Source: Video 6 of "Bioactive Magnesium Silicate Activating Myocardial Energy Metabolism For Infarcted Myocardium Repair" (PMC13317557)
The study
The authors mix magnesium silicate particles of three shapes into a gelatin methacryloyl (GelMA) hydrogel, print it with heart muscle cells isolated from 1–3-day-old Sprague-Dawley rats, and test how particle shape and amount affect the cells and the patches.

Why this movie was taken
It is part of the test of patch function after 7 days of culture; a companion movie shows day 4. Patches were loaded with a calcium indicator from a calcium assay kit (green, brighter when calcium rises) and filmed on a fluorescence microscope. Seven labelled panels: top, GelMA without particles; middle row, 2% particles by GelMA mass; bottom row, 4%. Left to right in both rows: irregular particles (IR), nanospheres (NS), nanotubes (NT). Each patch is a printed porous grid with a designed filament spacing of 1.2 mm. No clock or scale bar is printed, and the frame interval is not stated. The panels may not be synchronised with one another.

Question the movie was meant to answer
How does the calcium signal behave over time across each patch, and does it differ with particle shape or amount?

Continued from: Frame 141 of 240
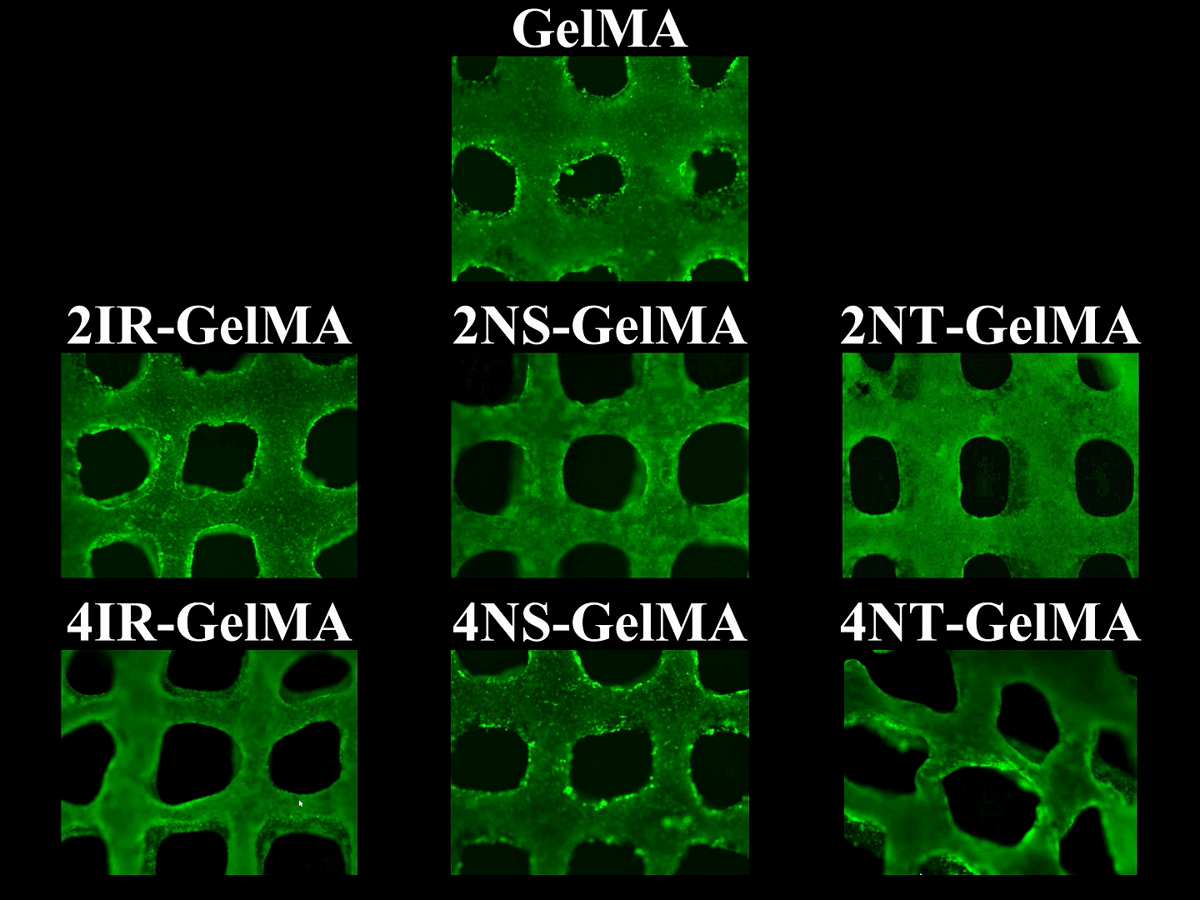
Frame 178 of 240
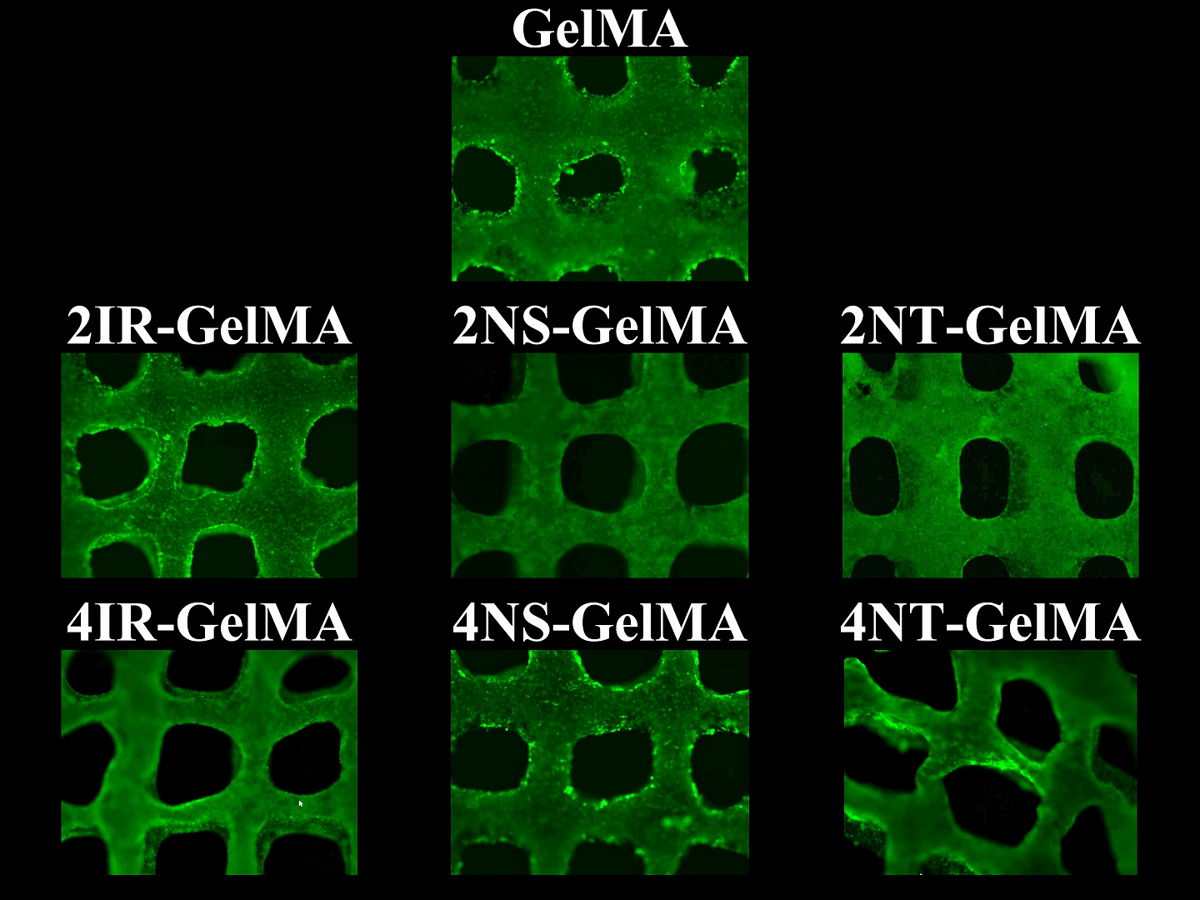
The 4NT cells complete another calcium cycle: signal jumps by frame 159, falls mostly by 171, stays low through 176, then rises at frame 177. Frame 178 catches this beat partway across the patch. Struts left of and above the central pore are bright, while those below and to its right lag, the same order as in earlier beats. The junction to the right has already shifted, beginning at frame 176, although its own signal has barely risen. Cells excited earlier, in or beyond the view, therefore probably contract first and pull the still-resting tissue. This makes excitation spreading from the left more likely, although focus may still contribute.

2NT fires at frames 142, 156 and 170, and 2NS at frames 155 and 169 to 171, so both keep nearly even intervals of about 15 frames.

4NS fires at frame 144 after a long pause, again recruiting its left flank, and at 161 without it. 4IR fires from left to right by frames 144 to 146; a later rise beside its left-hand pore from about frame 173 has not spread to the rest. 2IR rises below the central pore at frame 149 and above it at about 153, then fades. In GelMA, regions fire at different times between frames 144 and 178, so cells there are excitable but their regions are poorly synchronised.

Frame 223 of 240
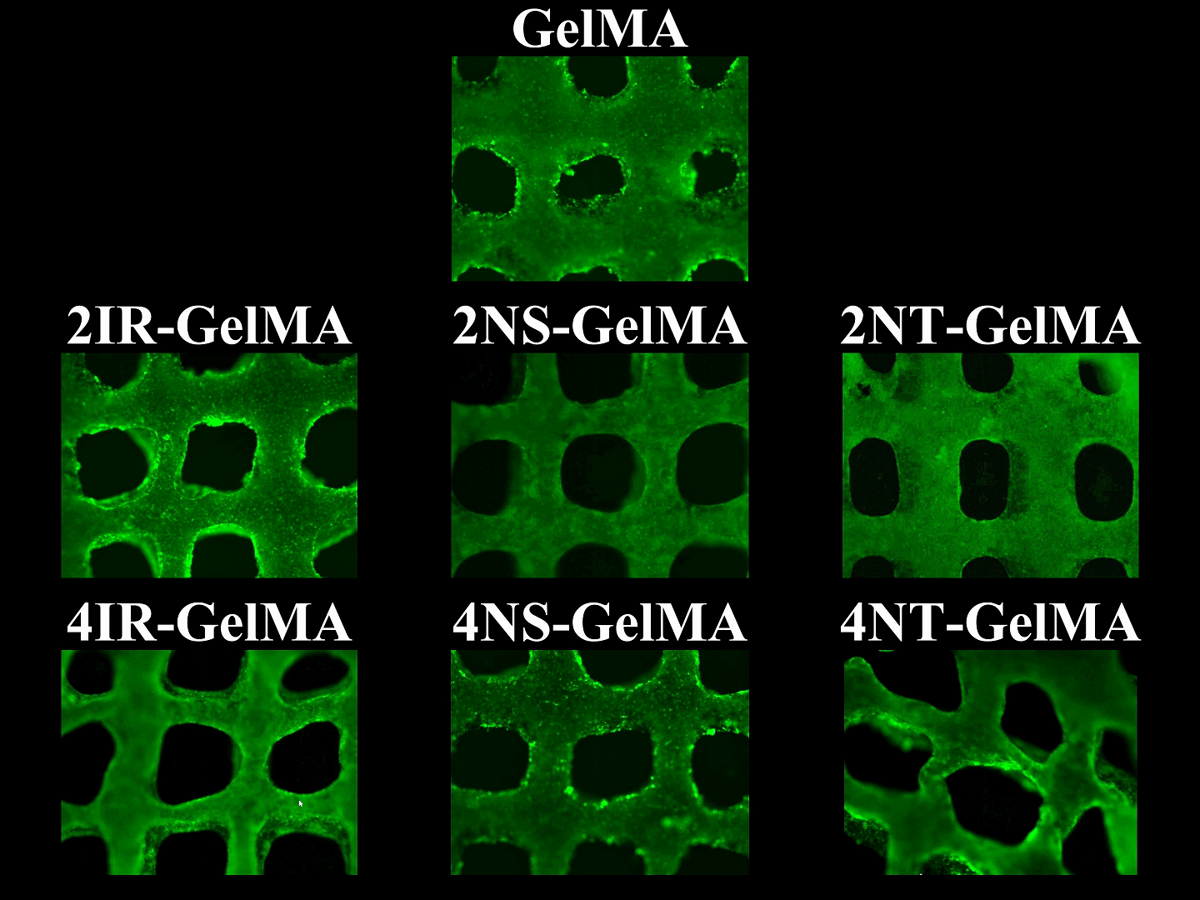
The 4NT cells still cycle without obvious rundown. After the beat of frame 178 they fire at frames 199 to 200, reach a low by 213, then jump across the struts at 217 and stay high to 223. The two intervals, about 23 and 17 frames, vary around the usual 20, so pacemaking is steady but not perfectly even. The strut junctions move at frame 216, ahead of the main calcium rise there, again suggesting that earlier-excited cells pull on them.

2NT fires at frames 185, 199 to 202 and 215, and 2NS at frames 186, 200 to 203 and 217. Their intervals and coordination remain alike.

2IR cells are silent until frame 207, then fire below the central pore by 210 and above it only by 215; the lower region begins to rise again at 223. The signal stays high because regions fire in turn and repeatedly, rather than because each cell clears calcium slowly. 4IR fires two clear waves from its left-hand pore, complete by frames 185 and 221. 4NS beats at frame 194, again without its left flank, and then stays quiet.

GelMA fires along its upper filaments at frames 186 to 187, then in a wave that starts below the left-hand pore at 207 and ends above it at 216. Its starting place has changed again, as competing pacemaking sites would produce.

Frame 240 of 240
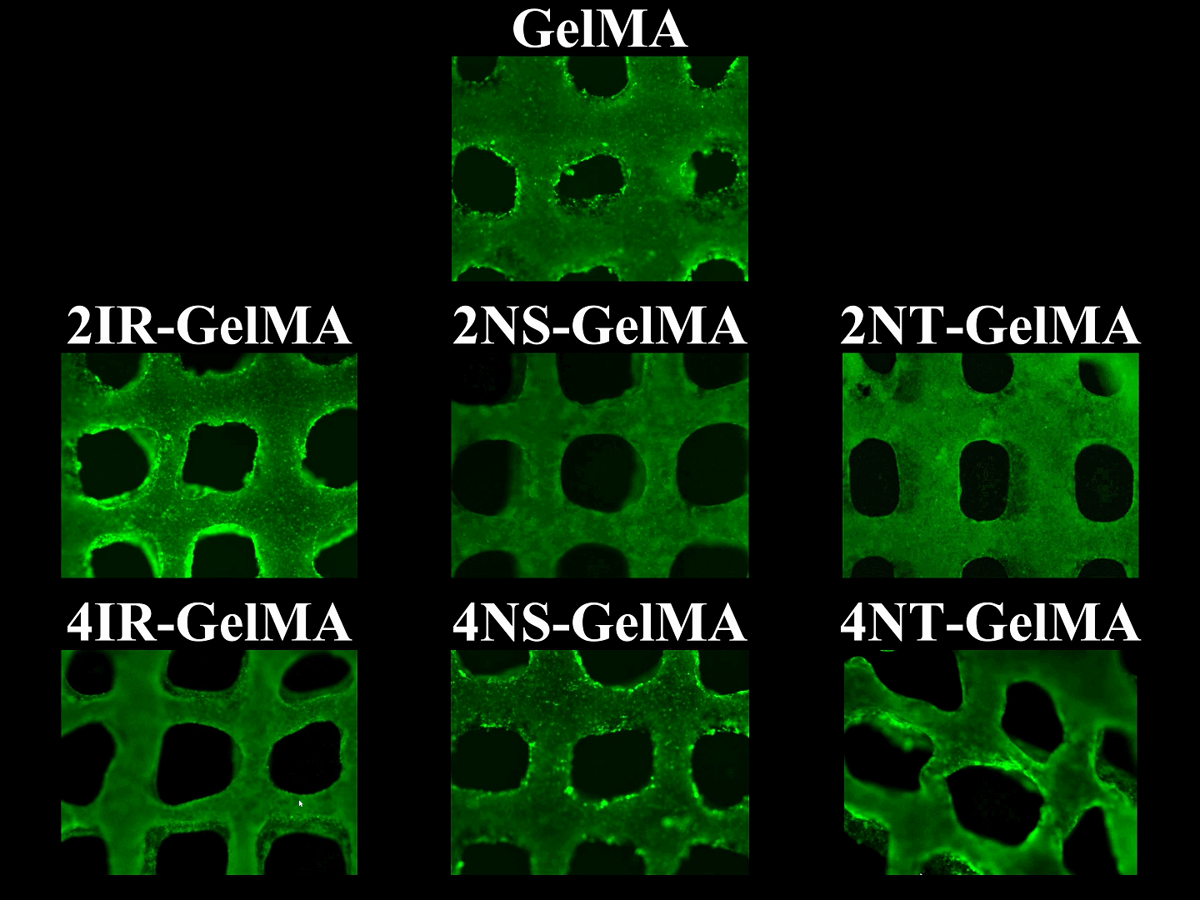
The 4NT cells complete one more cycle. Calcium falls steeply between frames 223 and 226, stays low through 236, then rises at 237, again about 20 frames after the last upstroke. Struts left of and above the central pore brighten first, and those to the right catch up by 240. The order has been the same whenever the spread was resolved, so a pacemaking region toward the left, in or beyond the view, with gap junctions passing excitation onward, is now more likely, though focus could still contribute.

2NT fires at frames 228 to 230 and 2NS at frames 231 to 234, the latter falling by 240. 2IR stays raised as its upper and lower regions fire again in turn. 4IR declines from its last wave. In GelMA the cells above the right-hand pore fire at frame 233 while the rest of the patch decays, so this excitation stays local. 4NS stays quiet after its last beat.

Over the movie, 4NT, 2NT and 2NS beat regularly, 4NT with the largest calcium change. 4NS, both IR patches and GelMA also fire, but with pauses, slow spread or regions out of step. With one field per condition, this suggests a combined effect of shape and dose without proving it.

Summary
The printed lattices carry neonatal rat heart cells, and all seven patches show recurring calcium transients. In such cells generally, L-type entry triggers sarcoplasmic reticulum release, and SERCA and sodium-calcium exchange then clear the calcium. Three patches beat regularly throughout. 4NT fires about every 20 frames (upstrokes near 20, 42, 60, 81, 101, 118, 140, 159, 177, 200, 217 and 237), 2NT about every 15 (16 upstrokes) and 2NS about every 16 (15 upstrokes). 4NT has much the largest change, and its struts shift most with each beat, suggesting contraction. The other four are active but uneven. 4NS beats at irregular intervals, its left flank joins only three times (frames 2, 91 and 147), and it is quiet after its frame 194 beat. 4IR sends slow waves from its left-hand pore, with a pause between about frames 60 and 105. 2IR fires in episodes, strongest at pore rims, and is silent from about 170 to 205. GelMA fires slow waves whose starting place changes, with regions often out of step. The 4NT lattice creeps across beats, and 2NT creeps too.

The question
The movie answers this partly. Calcium rises and falls repeatedly in every patch, but regularity, spread and size differ. 4NT, 2NT and 2NS fill the view within about three to five frames of onset, whereas GelMA, 2IR and 4IR often take about 6 to 12. Typical local change is about 20% in GelMA, 26 to 32% in five of the particle patches and near 100% in 4NT, where movement through focus inflates it. Dose matters differently by shape: from 2% to 4%, nanotubes give a larger, slower beat, nanospheres lose regularity, and neither irregular-particle patch is regular. The movie cannot establish that particles cause this, since it shows one field per condition. Unknown frame interval and panel timing prevent true rate and conduction-speed comparisons, and held frames blur upstrokes and intervals by a few frames.

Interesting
In 4NT, struts left of and above the central pore brighten before those to its right (19, 97, 177, 237), and the right-hand junction shifts before its own calcium rises. Excitation probably enters from the left, and cells already contracting pull on tissue still at rest. I am fairly confident of the order, less of the cause, because focus could contribute. Fast optical mapping of voltage and calcium, with and without a gap-junction blocker or blebbistatin, would test it.

In GelMA and 2IR the starting place changes between waves: above the right-hand pore at frame 4 in GelMA, but below the left-hand pore at 106 and 207. Competing pacemaking sites in weakly coupled tissue would do this. Neonatal rat monolayers on silicone likewise fired from more sites than on glass, which the authors linked partly to lower connexin-43 expression (PMC4452796). Connexin-43 staining and mapping of a wider field would test whether particles change coupling.

In 4NS, the left flank misses most beats and joined two of the three times that the rest had paused for at least 25 frames (91 and 147, but not 194). This suggests conduction block that recovers with rest, but few events support it. Pacing at different intervals would show whether block depends on rate.

Both nanotube lattices creep by up to about a tenth of the pore spacing, unevenly across the view, while 2NS does not. Cell traction may be remodelling the gel, or the patches may be drifting. Fiducial beads, blebbistatin and a cell-free patch would separate these.

